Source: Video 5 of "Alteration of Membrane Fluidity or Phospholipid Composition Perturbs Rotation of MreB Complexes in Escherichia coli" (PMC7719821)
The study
The authors ask whether membrane phospholipid composition and membrane fluidity matter for the behaviour of MreB, a bacterial actin that is part of the complex building the cell wall in rod-shaped Escherichia coli. They film fluorescent MreB in live cells on agarose pads.

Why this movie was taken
It belongs to a temperature experiment. The cell is probably a mutant lacking anionic phospholipids (phosphatidylglycerol and cardiolipin), grown at 37°C, put on an M9 agarose pad and filmed with the objective at 28°C or after heating to 42°C. The file has no descriptive caption; its number was matched by file order, so the exact condition (probably 28°C, the first one filmed) is unsure. Green is MreB-msfGFP, a fluorescent fusion showing where MreB is. Single panel. The printed clock runs from 0 to 60, without a unit (probably seconds; 21 frames, so about 3 s apart). No scale bar is visible.

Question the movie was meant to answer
How does MreB behave over time in this cell at the temperature used?

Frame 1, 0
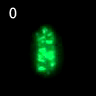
MreB-msfGFP marks a bacterial actin that sits on the inner face of the cytoplasmic membrane of this single *E. coli* cell. In rod-shaped cells generally, ATP-bound MreB assembles into short double filaments that bind the membrane through an amphipathic helix and align roughly around the circumference. Through RodZ, MreC and MreD, they connect to the wall synthases RodA and PBP2. Insertion of new peptidoglycan then pushes the filaments around the cell, usually at some tens of nanometres per second or less, so a minute should be enough to reveal movement. If this is the mutant lacking phosphatidylglycerol and cardiolipin, the movie asks whether MreB still moves in a membrane of altered charge and fluidity at this temperature.

MreB is now unevenly assembled: separate foci and short, transverse or oblique bars lie along the cylinder, and the largest accumulation is near mid-length, where neighbouring assemblies cannot be resolved. The weaker signal between them is probably unassembled MreB plus out-of-focus fluorescence. Some foci reach into one cap; in other work MreB is largely kept from normal poles, and anionic lipids contribute to that exclusion, so this would fit the mutant but does not prove it. One frame cannot show motion.

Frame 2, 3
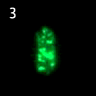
Most MreB assemblies hold their places over this step, so the filaments stay bound to the membrane without measurable travel. The foci in the cap, the transverse bar nearest it and the two bright assemblies toward the opposite end all reappear where they were. This does not yet mean MreB is stalled: if the clock is in seconds, a filament driven by wall synthesis at typical speeds would shift less than about 100 nm, close to what this image can resolve.

One assembly does look different. The short oblique bar below the cap now appears as a compact focus near its former inner end. The filament may have shortened or slid around the circumference, or part of it may have left focus; later frames must decide.

Signal falls across the whole cell, which is more likely bleaching of msfGFP than MreB loss. That dimming probably also explains why the mid-length accumulation now resolves into an oblique band and separate foci, rather than real disassembly.

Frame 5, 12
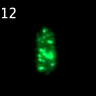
Most MreB assemblies remain bound in place, but one now shows a short shift. The cap focus, the row of foci along one flank and the two assemblies near the opposite end keep their positions through clock 12 to within a few tens of nanometres if the cell is about 1 µm wide. If the clock is in seconds, a filament pushed at 20–40 nm/s would have moved roughly 200–350 nm, so these are slower or stationary. That need not be a defect: in healthy *E. coli* only about a third of MreB assemblies show directed motion in rich medium, and fewer in poor medium (PMC5467245).

The exception is the oblique assembly on the shoulder of the cap, next to the bar that compacted by clock 3. Its bright part shifts inward by nearly 0.1 µm, toward that compact focus, while it dims. About 9 nm/s would suit slow transport by wall synthesis, but loss of MreB from the outer part of a fixed bar could look the same. The transverse bar just below also loses a little of its inner end.

At mid-length, one assembly gradually separates from the dense oblique band; continued bleaching could reveal this gap without filament breakage.

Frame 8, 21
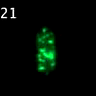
MreB still stays bound mostly in place, and the main change is loss from one bar. The transverse bar near the cap gives up its inner part, with the sharpest drop between clock 15 and 18, while its outer end stays put. This fits shortening, or sliding toward the side where the curved membrane foreshortens the bar.

The shoulder assembly that had been shifting inward now stops and holds its place through clock 21. It lies roughly in line with the compact focus next to it. From clock 15 a further focus becomes distinct by the opposite flank and keeps its brightness while the cell as a whole dims, so MreB is probably gathering there or that site is coming into better focus.

The bright part of the assembly beside the dense mid-length band changes position by only about 0.03 µm, if the cell is about 1 µm wide, which is too little to call movement.

The cap focus and dense oblique band persist. Slow, stalled or simply inactive assemblies all remain possible, and nothing here shows whether lipids or temperature are responsible.

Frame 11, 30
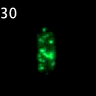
MreB assemblies still stay bound in place, while several sites remodel. The transverse bar near the cap continues its trend: its inner end retreats until only a compact focus remains by the flank, while its outer end barely moves. If the cell is about 1 µm wide, the bar has gone from roughly 0.4 µm to about 0.2 µm since the start, which is near the width of a single blurred focus. Local loss of MreB and slow sliding around the curved flank both still fit.

Below the cap, neighbouring foci now form two short oblique bars. The gaps between the foci fill in while the bars hold their brightness and the cell as a whole dims by about a fifth, so MreB is probably joining these sites or they are coming into better focus. The blur is too large to show whether filaments have really joined end to end.

Near the opposite end, the terminal bar dims faster than the cell as a whole, at both ends, leaving a compact focus at the same place. Local MreB loss or uneven bleaching would explain that without travel. The mid-length assembly beside the dense band stays where it was, and the cap focus weakens but remains.

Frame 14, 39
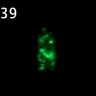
Most MreB assemblies stay anchored through clock 39, but one focus gives the clearest sign of travel so far. It lies beside the terminal assembly near the opposite end, and between clock 30 and 39 its peak shifts inward from the flank in successive small steps, by about 0.09 µm if the cell is about 1 µm wide. It briefly brightens at 36 against the general dimming. At about 10 nm/s, if the clock is in seconds, this is the low end of speeds reported for active Rod complexes (PMC7089770), so slow transport by wall synthesis is possible. One unresolved assembly fading as its neighbour gains MreB would look much the same.

The compact flank focus left by the transverse bar does not move over these nine units. A bar sliding steadily around the circumference should have kept going, so shortening in place, by local MreB loss or uneven bleaching, is now the better explanation there. The mid-length assembly also stays fixed.

The cap focus weakens sharply, mostly after clock 36, while the flank focus stays bright. Uniform bleaching does not explain that contrast; MreB may be leaving the cap membrane, or the assembly may be slipping out of focus, as its blurred outline allows.

The two oblique bars below the cap persist in every frame, so they are probably real elongated assemblies.

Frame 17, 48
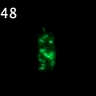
MreB assemblies settle again: the focus that had been shifting beside the terminal assembly slows and stops by about clock 42–45, then holds its new place. A short run that ends in arrest would fit a Rod complex pausing, which tracked PBP2 molecules do in other work (PMC7089770), but a finished hand-over between two neighbouring sites fits as well. The two oblique bars below the cap keep their position and tilt. The flank focus has now held for about 18 clock units, and the mid-length assembly has not travelled at all.

The dense accumulation resolves into a thin oblique band with a separate patch beside it at the flank. Since the band keeps its path as its surroundings dim, it was probably there throughout, with blur and neighbouring MreB hiding it.

One site goes against the general dimming: the flank assembly nearer the opposite end lengthens along the cell axis by clock 48 without losing brightness, as its end toward mid-length brightens. Local MreB gain, or filaments coming into focus, could explain this. The cap focus stays faint and narrows without reappearing nearby, so it gives no sign of travel, though loss and defocus remain unresolved.

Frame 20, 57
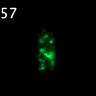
MreB stays anchored almost to the end of the minute, long enough to argue against even slow, steady travel for the clearest assemblies. The flank focus has held since clock 30, and the mid-length assembly has kept the same place, within a few hundredths of a micrometre, since clock 12. If the clock is in seconds and the cell about 1 µm wide, 10 nm/s over 27 seconds would have carried them roughly a quarter of the cell width. The focus that shifted earlier beside the terminal assembly also stays where it stopped. Most of these filaments are therefore probably not being pushed by wall synthesis at present. Stalling is one reading, but many MreB assemblies are immobile in healthy cells too (PMC5467245), and this cell alone cannot say whether lipids, temperature or poor growth on the pad matters.

The two oblique bars below the cap lose definition in place: the flank-side bar becomes a diffuse patch from clock 54, and the other is shorter by 57. MreB may be leaving them, but weak signal or a slight focus change could do the same. At mid-length, the oblique band persists while the gap beside it fills in, so the separation I noted at clock 48 was not lasting. The cap focus keeps fading without moving away.

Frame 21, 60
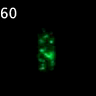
MreB does not visibly rearrange in the last three clock units. The flank focus, the mid-length assembly, the oblique band and the two assemblies near the opposite end all keep their places, and the bar nearest the cap persists without shortening further. The diffuse patch beside it and the faint cap focus differ only by about the frame-to-frame flicker.

Over the whole minute, then, most MreB in this cell stays at fixed sites while individual assemblies shorten, fade or brighten, partly through bleaching. Two small assemblies are exceptions: one on the cap's shoulder early on and one beside the terminal assembly around clocks 27–42. Each shifted by about 0.1 µm and stopped. That argues against most filaments being carried steadily around the circumference by active wall synthesis, and leaves room for a few short, slow runs. Stalled complexes, weak coupling, or a large share of normally inactive filaments would all fit. The speed limits assume a cell about 1 µm wide and a clock in seconds, and faint or overlapping assemblies could move unseen. Blaming altered lipids, low membrane fluidity or temperature would need matched wild-type cells and the same mutant at the other temperature.

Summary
MreB-msfGFP reports membrane-bound actin assemblies that, in other work, guide wall synthases and are pushed around the rod as new peptidoglycan is inserted. In this cell, MreB keeps most of its sites throughout the movie. At clock 0 it forms foci, transverse or oblique bars and a dense mid-length accumulation. Between clock 0 and 30, the transverse bar near the cap loses its inner part and becomes a flank focus, which then holds through 60. Two small assemblies shift inward by about 0.1 µm, if the cell is about 1 µm wide, and then stop: one on the cap's shoulder between 0 and 12, and one beside the terminal assembly near the opposite end between about 27 and 42. Two oblique bars form or become resolved below the cap by 30; one becomes diffuse from 54. The cap focus fades, mostly after 36, while the flank assembly nearer the opposite end lengthens along the cell axis. The oblique mid-length band persists. Overall signal falls to about a quarter, probably through msfGFP bleaching, so much of the apparent MreB loss may be optical. Persistent sites with changing contents suggest that most complexes are inactive, stalled or weakly coupled during this minute.

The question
The movie partly answers it. Most MreB stays in place for the whole minute, without the steady circumferential travel expected at 10–40 nm/s (PMC7089770). Clocks 30, 48 and 60 show this best: the flank focus, mid-length assembly and oblique band hold position while surrounding signal dims. Clocks 0, 12 and 30 show the main remodelling, and clocks 30 to 42 the best candidate for slow movement. Another movie of the study, showing a different cell on the same 0–60 clock, rearranges far more: over 30 clock units its pattern correlation falls to about 0.7, against 0.9 here. Movement on this scale can therefore be seen in such recordings, but that cell's strain and temperature are not stated, so it is not a matched control. Immobility alone is not a defect, because only about a third of MreB assemblies show directed motion in *E. coli* in rich medium, and fewer in poor medium (PMC5467245). Movement by faint or overlapping assemblies could be missed. The movie cannot assign the immobility to lipids, fluidity or temperature.

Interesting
1. Below the cap, two MreB bars tilt in opposite directions (clocks 30 and 48). Filaments may be poorly aligned with the circumference, or may lie on opposite membrane faces. The tilts are clear, the cause uncertain; three-dimensional or polarised super-resolution imaging could decide.

2. MreB occupies one cap early and fades there faster than at the nearby flank (clocks 30 to 48). Altered membrane charge may admit MreB to poles without holding it, but defocus is equally plausible. Refocused stacks, a membrane dye and restored anionic lipids would test this.

3. A faint focus beside the terminal assembly near the opposite end moves inward in successive steps between clocks 27 and 42, then stays until 60. At roughly 7–10 nm/s, if the clock is in seconds, it could be a rare slow run of a filament that then pauses, or one assembly fading as its neighbour gains MreB. The shift is clear, the cause uncertain; sparse single-molecule tracking, with and without the PBP2 inhibitor mecillinam, would test for wall-driven movement.

